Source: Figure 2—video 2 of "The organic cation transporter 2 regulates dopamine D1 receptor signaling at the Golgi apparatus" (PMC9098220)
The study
The authors use fluorescent nanobody sensors in living cultured cells and mouse striatal neurons to ask where in the cell the dopamine D1 receptor (D1DR) becomes active, and whether the membrane transporter OCT2 plays a part. Dopamine itself does not cross membranes freely.

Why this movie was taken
It tests the effect of adding extra OCT2 to HEK293 cells. The cells express Snap-tagged D1DR (magenta, left panel, far-red Snap dye), Nb6B9-GFP (cyan, middle panel), a nanobody that binds the receptor only in its active shape, so its position reports where active receptor is, and overexpressed OCT2-mApple (yellow, right panel). The three panels show the same field. 10 µM dopamine is added during the recording; the printed clock runs from -140 s to 980 s, with 0 presumably the addition. Spinning disk confocal, 60x objective, one image every 20 s. Scale bar length is not stated for the movie (10 µm in the related figure).

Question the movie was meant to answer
In HEK293 cells overexpressing OCT2, does the distribution of the active-receptor sensor change after dopamine, and if so where and when?

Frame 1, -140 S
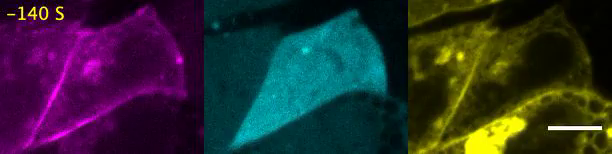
The D1 dopamine receptor is a Gs-coupled receptor that binds dopamine on its extracellular face, or on the lumenal face when it sits in an organelle. Dopamine is mostly a charged cation at physiological pH, so it reaches plasma-membrane receptors directly but needs a transporter to reach internal ones. OCT2, a facilitative organic cation transporter, could carry it into the cytosol, and possibly onward into an organelle lumen. Nb6B9-GFP is a cytosolic nanobody that docks on the cytoplasmic face of active receptor, so it should leave the cytosol for whichever membrane holds active D1DR.

Before dopamine, the central cell is at rest. Its D1DR lines the plasma membrane and cell contacts and also fills a patchy cluster beside the dark, probably nuclear, region; this is probably Golgi, though no Golgi marker is shown and endosomes could contribute. OCT2 occupies the cell borders and a similar internal cluster, so transporter lies near both receptor pools. Nb6B9 is diffuse through the cell, with no rim along the receptor-rich membrane, indicating little active receptor there. One small pre-existing nanobody spot near the cluster is a baseline to remember. Neighbouring cells carry little sensor, and one below holds a very dense internal OCT2 accumulation, probably from overexpression, so this one cell provides the readout.

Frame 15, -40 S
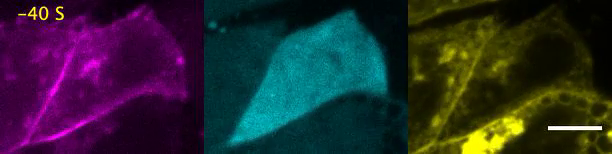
The cell stays at rest: without added agonist, D1DR is not recruiting detectable nanobody at either the plasma membrane or the internal cluster. Nb6B9 remains diffuse to the cell edge, while D1DR and OCT2 keep their places at the borders and beside the probable nucleus. A small round spot below the cluster also carries both receptor and transporter, again without sensor. Having receptor and transporter on these membranes is therefore not enough to gather the sensor there.

The small nanobody spot fades to a trace at -120 to -100 s and cannot be told from noise after that, so it is not the lasting baseline feature I suggested. No D1DR spot lies under it. It was probably a mobile vesicle or small aggregate that dispersed or left the focal plane.

Nb6B9 also fills the OCT2-poor region, sparing one patch that may be a nucleolus. If this region is the nucleus, the small fusion protein probably enters it, giving a second reserve of free sensor. OCT2-mApple looks slightly dimmer overall, more likely bleaching than transporter loss, and the neighbour's dense accumulation shifts only slightly.

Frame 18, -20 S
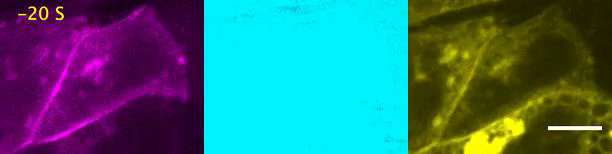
The receptor and transporter show no sign of a response yet: D1DR still lines the plasma membrane and cell contacts and fills the cluster beside the probable nucleus, and OCT2 keeps the same borders and internal patches. The D1DR contour is slightly shifted and sharper along the free edge, more likely a small change in focus or position than trafficking.

The state of active receptor cannot be read at this moment. Nb6B9-GFP saturates everywhere, including the cell-free gap where no sensor exists, so this is stray light rather than nanobody expression or recruitment. The OCT2 background rises in the gap too, which fits light entering the chamber, perhaps as it was opened to add dopamine. If so, the drug may arrive close to now, but no frame shows that directly. The diffuse nanobody at -40 s is therefore the last usable baseline against which recruitment to either membrane pool must be judged.

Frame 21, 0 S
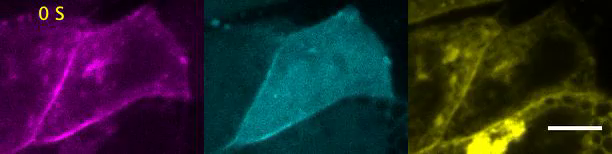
D1DR at the plasma membrane is now becoming active: Nb6B9 has begun to leave the cytosol and line the cell's left contact and the left half of its lower border. A small patch of sensor on the free edge matches a D1DR-rich spot there. Diffuse sensor drops by about 16% in the cytosol and 12% in the probable nucleus since -40 s, against about 6% in the sensor-poor neighbour, so the rim is probably filled from both free pools, though bleaching accounts for some of the loss. The receptor outline has barely changed, so the rim most likely reports a switch in receptor shape rather than new receptor delivery. The cell showed no such rim at -40 s, so dopamine has probably already reached it, which supports the idea that the stray light at -20 s marked the addition.

The surface pool probably responds first because its binding site faces the medium, and a small cytosolic nanobody can cross the cell within seconds. Much sensor is still diffuse, so recruitment is partial. The internal D1DR cluster shows no matching enrichment; one small nanobody spot nearby could be another transient like the early one. OCT2 has not visibly redistributed.

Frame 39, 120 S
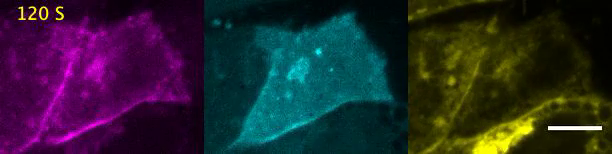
D1DR in the internal pool is now becoming active as well. Nb6B9 gathers faintly at 20 s on the D1DR- and OCT2-bearing cluster beside the probable nucleus, about 27% above its surroundings. It reaches 42-47% above by 40-100 s and is still there at 120 s, when receptor and transporter contrast dip with it. A smaller receptor- and transporter-bearing spot below the cluster gains sensor too, faintly at 20-60 s and clearly by 80-120 s.

Both sites held receptor before dopamine, and 20-40 s is short for endocytosis to deliver surface receptor, so resident receptor probably switched shape. That would require dopamine in the lumen, consistent with OCT2 carrying it across the plasma membrane and perhaps the organelle membrane. One cell without an OCT2-poor comparison cannot prove this.

Surface activation strengthens along the lower border through 120 s, while the crisp rim at the left contact weakens. There the cell spreads a thin, sensor-filled sheet from the contact's upper end over or under its neighbour by 80 s; this is probably actin-driven, but its trigger is unknown. A compact sensor spot near the cluster, bright from 20 s, and a fine dot over the probable nucleus from 40 s have no clear D1DR match and could be aggregates.

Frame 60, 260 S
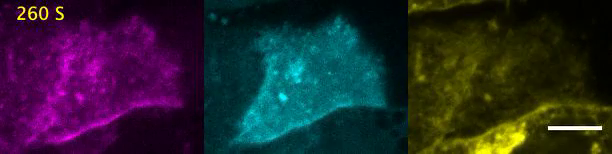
D1DR activity builds at the discrete vesicle below the main internal cluster. Nb6B9 there nearly doubles in contrast from 120 to 180 s and then levels off through 260 s. The D1DR and OCT2 spots that were faint at this site before dopamine brighten in step with it. Because the transporter rises too, the change is more than receptor switching on: the organelle may be collecting internalised D1DR with OCT2, or moving into focus. It could be an endosome or a detached Golgi element, which would look alike without a marker.

The original cluster still holds sensor but becomes patchier, so internal activation is sustained. The compact sensor spot beside it fades after 220 s and is almost gone by 260 s, so its persistence was limited.

Sensor on the lower border weakens modestly in its left part while the right part keeps its rim, so surface activation continues. The left contact loses its crisp D1DR line and becomes granular. From about 200 s, receptor and OCT2 signal also creeps over the probable nucleus while sensor dims at the free edge, so the focal plane is probably moving toward another surface of the cell, which explains part of these changes.

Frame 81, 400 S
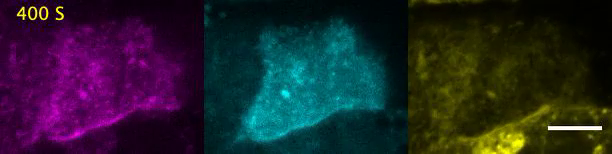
D1DR activity is now being sustained inside the cell more than it is spreading. The vesicle below the main cluster keeps Nb6B9, D1DR and a fainter OCT2 spot together from 260 to 400 s, with only small movements and steady sensor. It is therefore a lasting organelle holding active receptor, unlike the earlier transient nanobody spots. Its identity is still open, because an endosome or a Golgi-derived compartment would look alike here.

The original cluster still holds sensor, but with less contrast at 400 s. D1DR and OCT2 contrast falls there by about the same amount, so a focus change, bleaching or redistribution explains this better than receptor deactivation.

The surface pool also remains active: the Nb6B9 rim on the D1DR-rich lower border has persisted, only a little weaker than at 260 s, and the D1DR line beneath it loses contrast as well. The cell's lower-left tip rounds and pulls in, and its upper edge becomes concave. D1DR puncta become clearer toward the free edge by 360-400 s. The sensor's fine pattern there follows the receptor's more closely than at 260 s, so these sites probably carry active receptor, whether in endosomes or on membrane newly in focus.

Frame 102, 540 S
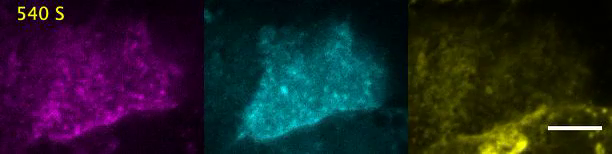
D1DR is becoming distributed among many small puncta, while the earlier internal sites remain active. From about 460 s the receptor turns increasingly granular across the cell, and by 540 s its lower-border line is fainter and beaded. Agonist-driven endocytosis could do this: dopamine causes pronounced D1DR internalisation in other work (PMC12232300). Nb6B9 also becomes grainier from 480 s, and its fine pattern matches the receptor's across the cell (correlation 0.73, near zero when one image is shifted, and 0.13 before dopamine). Most receptor-rich puncta therefore probably carry active receptor, although folds holding extra cytosol could add to the match.

Puncta also appear over the receptor-poor, probably nuclear region, so the focal plane may have moved toward a membrane above or below it. That would mimic internalisation, and could also explain why the original cluster shrinks to a weaker sensor patch by 520-540 s.

The vesicle below that cluster still holds concentrated sensor, slightly smaller by 540 s, with a faint OCT2 spot. Active receptor therefore persists there for minutes, and the sensor rim on the lower border, though softer, shows that surface activation has not ended.

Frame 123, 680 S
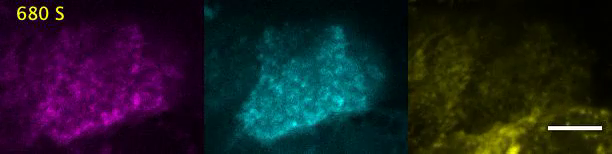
Active D1DR is now found in many small sites, while the discrete internal organelles stop standing out. Nb6B9 has turned coarsely granular by 680 s, and its grains keep following the receptor pattern. A D1DR punctum near the right part of the lower border carries sensor at 600 s, and D1DR-rich patches in that area coincide with sensor at 680 s. This supports my earlier suggestion that many puncta hold active receptor. They could be endosomes formed after agonist-driven internalisation, or receptor clusters on the plasma membrane seen face-on.

The original cluster's remaining sensor patch disperses after 540 s. The vesicle below it stays compact until about 580 s, then spreads and dims to a patchy remnant by 680 s. Its D1DR and OCT2 spots fade with the sensor, so deactivation alone cannot explain this: the organelle has broken up, moved away or left the focal plane. The neighbour's OCT2 accumulation blurs and the lower-border rim broadens too, which favours a focal shift. Loss of these sites therefore cannot be read as the end of internal signalling.

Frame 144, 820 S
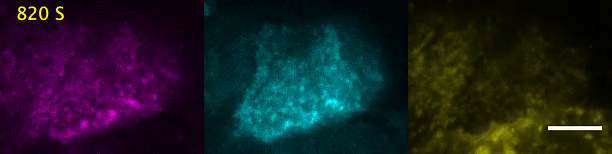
D1DR activity persists in discrete puncta, now with better evidence that individual puncta hold active receptor. Near the right part of the lower border, one Nb6B9 patch stays concentrated throughout, changing from a compact patch to two lobes by 740 s, two close spots at 800 s and a merged, elongated patch at 820 s. Bright D1DR lies at the same site. A smaller D1DR punctum deeper in the cell also carries sensor from about 720 s, then fades by 820 s. Neither has a clear OCT2 counterpart.

The lobed patch is probably a group of closely packed endosomes shifting or fusing, although receptor clusters on a face-on plasma membrane remain possible. Either way, sensor still bound more than 13 minutes after dopamine means activation has not fully shut off.

The D1DR line along the lower border breaks further into beads and its sensor rim becomes less continuous, consistent with internalisation or drifting focus. The original internal cluster does not reappear, so its later state stays unreadable.

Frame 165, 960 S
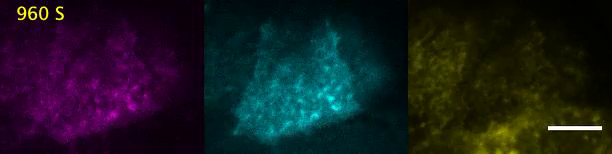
D1DR activity continues about 16 minutes after dopamine, mainly at puncta set in from the lower border. The Nb6B9 patch near the right part of that border stays close to the same place, still over bright D1DR, and is again resolved as closely spaced spots at 920-960 s. This site has now held active receptor for several minutes, which fits a slow-moving endosome group or a stable receptor cluster on a face-on plasma membrane.

Deeper in the cell, two neighbouring sensor spots, already separate at 820 s, run together as an elongated shape at 840 s, part again by 860-880 s, and weaken after 900 s. The upper spot lies on a D1DR spot and, in most of these images, a faint OCT2 spot, so it is probably a small organelle carrying active receptor and some transporter. Two vesicles touching and separating, or joined briefly by a tubule, would both look like this.

The beaded D1DR line on the lower border loses contrast by 960 s, as does its sensor rim. Internalisation would explain that, but D1DR and OCT2 also soften and dim more widely, so focus drift or bleaching probably contributes. The original cluster remains unreadable.

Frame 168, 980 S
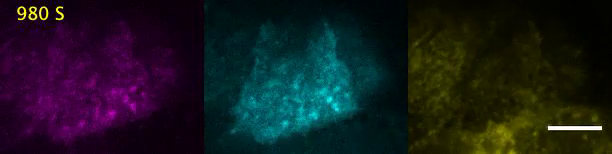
D1DR is still active in puncta when the recording ends, more than 16 minutes after dopamine, and the sensor has not returned to its even resting distribution: its fine pattern still follows the receptor's. The long-lived Nb6B9 group near the right part of the lower border keeps its place over D1DR-rich spots. A second sensor group, closer to the border itself, sits on one of the brightest D1DR patches. Farther along the border, a sensor spot sharpens over a D1DR punctum; one frame cannot separate new activation from movement into focus.

Overall, this cell activated surface D1DR first, the internal cluster and the small vesicle below it from about 20-40 s, and scattered puncta over later minutes. Both internal sites held D1DR and OCT2 before dopamine, so the early internal response fits OCT2-assisted dopamine entry, but proving OCT2's role needs cells without it. The cluster's final state remains unreadable.

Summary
D1DR is a Gs-coupled receptor whose ligand site faces the medium, or the lumen when the receptor sits in an organelle. Nb6B9, a cytosolic nanobody, docks on active receptor, while OCT2, an efficient dopamine carrier in HEK293 uptake assays (PMC8657982), could carry dopamine across membranes. At rest (-140 to -40 s), D1DR and OCT2 occupied the plasma membrane, an internal cluster, probably Golgi, and a small spot below it, but Nb6B9 stayed diffuse. Stray light hid the sensor at -20 s, probably as dopamine was added. By 0 s, Nb6B9 lined part of the D1DR-rich border and diffuse sensor had dropped, so surface receptor was active. The internal cluster recruited it faintly at 20 s and fully at 40-100 s, probably through resident receptor. The spot below gained sensor from 20 s, levelled off by 180 s and held it until about 580 s. From about 460 s receptor became granular, and the sensor's fine pattern kept following the receptor's until 980 s. The puncta may be endosomes, but the focal plane drifted from about 200 s, so face-on plasma-membrane clusters are also possible. The original cluster became unreadable after about 540 s.

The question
Yes: in this cell, Nb6B9 moved from an even cytosolic distribution to D1DR-bearing membranes after dopamine. It reached the plasma membrane by 0 s, the internal cluster and a separate small structure from 20 s, and scattered puncta later. The movie answers the distribution question clearly for the first minutes: compare -140 to -40 s with 0, 40 and 120 s, then 260-400 s. It answers only partly for later times, because focus drift and dimming blur where the sensor sits. It does not by itself show that OCT2 causes the internal response. A companion recording of one HEK293 cell without added OCT2 gave a surface rim, but its sensor rose only about 10% over internal D1DR in the first minutes, against about 45% here, while another cell given SKF81297 recruited sensor strongly to its Golgi marker. That agrees with a role for OCT2, as does OCT3-dependent norepinephrine access to Golgi receptors in cardiac myocytes (PMC6726460), but single cells with different expression cannot settle it.

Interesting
1. The sensor-bearing structure below the cluster held D1DR and OCT2 before dopamine, and all three signals then rose together until about 180-260 s. D1DR and its transporter may share an organelle that sustains signalling, or it may partly have moved into focus. Co-localisation is fairly sure; identity is unknown. Rab5, Rab7 and Golgi markers, with endocytosis blocked and z-stacks, would test this.

2. The sensor-expressing cell changed outline: within about 80 s of dopamine it spread a thin sheet at the upper end of its left contact, later its lower-left tip rounded, and by 400-980 s its upper edge was concave between two projections. Dopamine-driven cAMP might alter contractility or adhesion. The early sheet precedes the clear focal drift, but the later shape may largely be the cell's footprint coming into focus. Confidence in a dopamine effect is low. Z-stacks with a membrane dye, vehicle controls and PKA inhibition would separate these.

3. Before dopamine, OCT2 outlined several round, dark compartments in the neighbouring cell, next to its dense accumulation. These may be vacuoles reflecting overexpression stress, or surface blebs. Their presence is fairly sure; their nature is not. Lysosomal markers, a fluid-phase dye and lower OCT2 expression would test this.

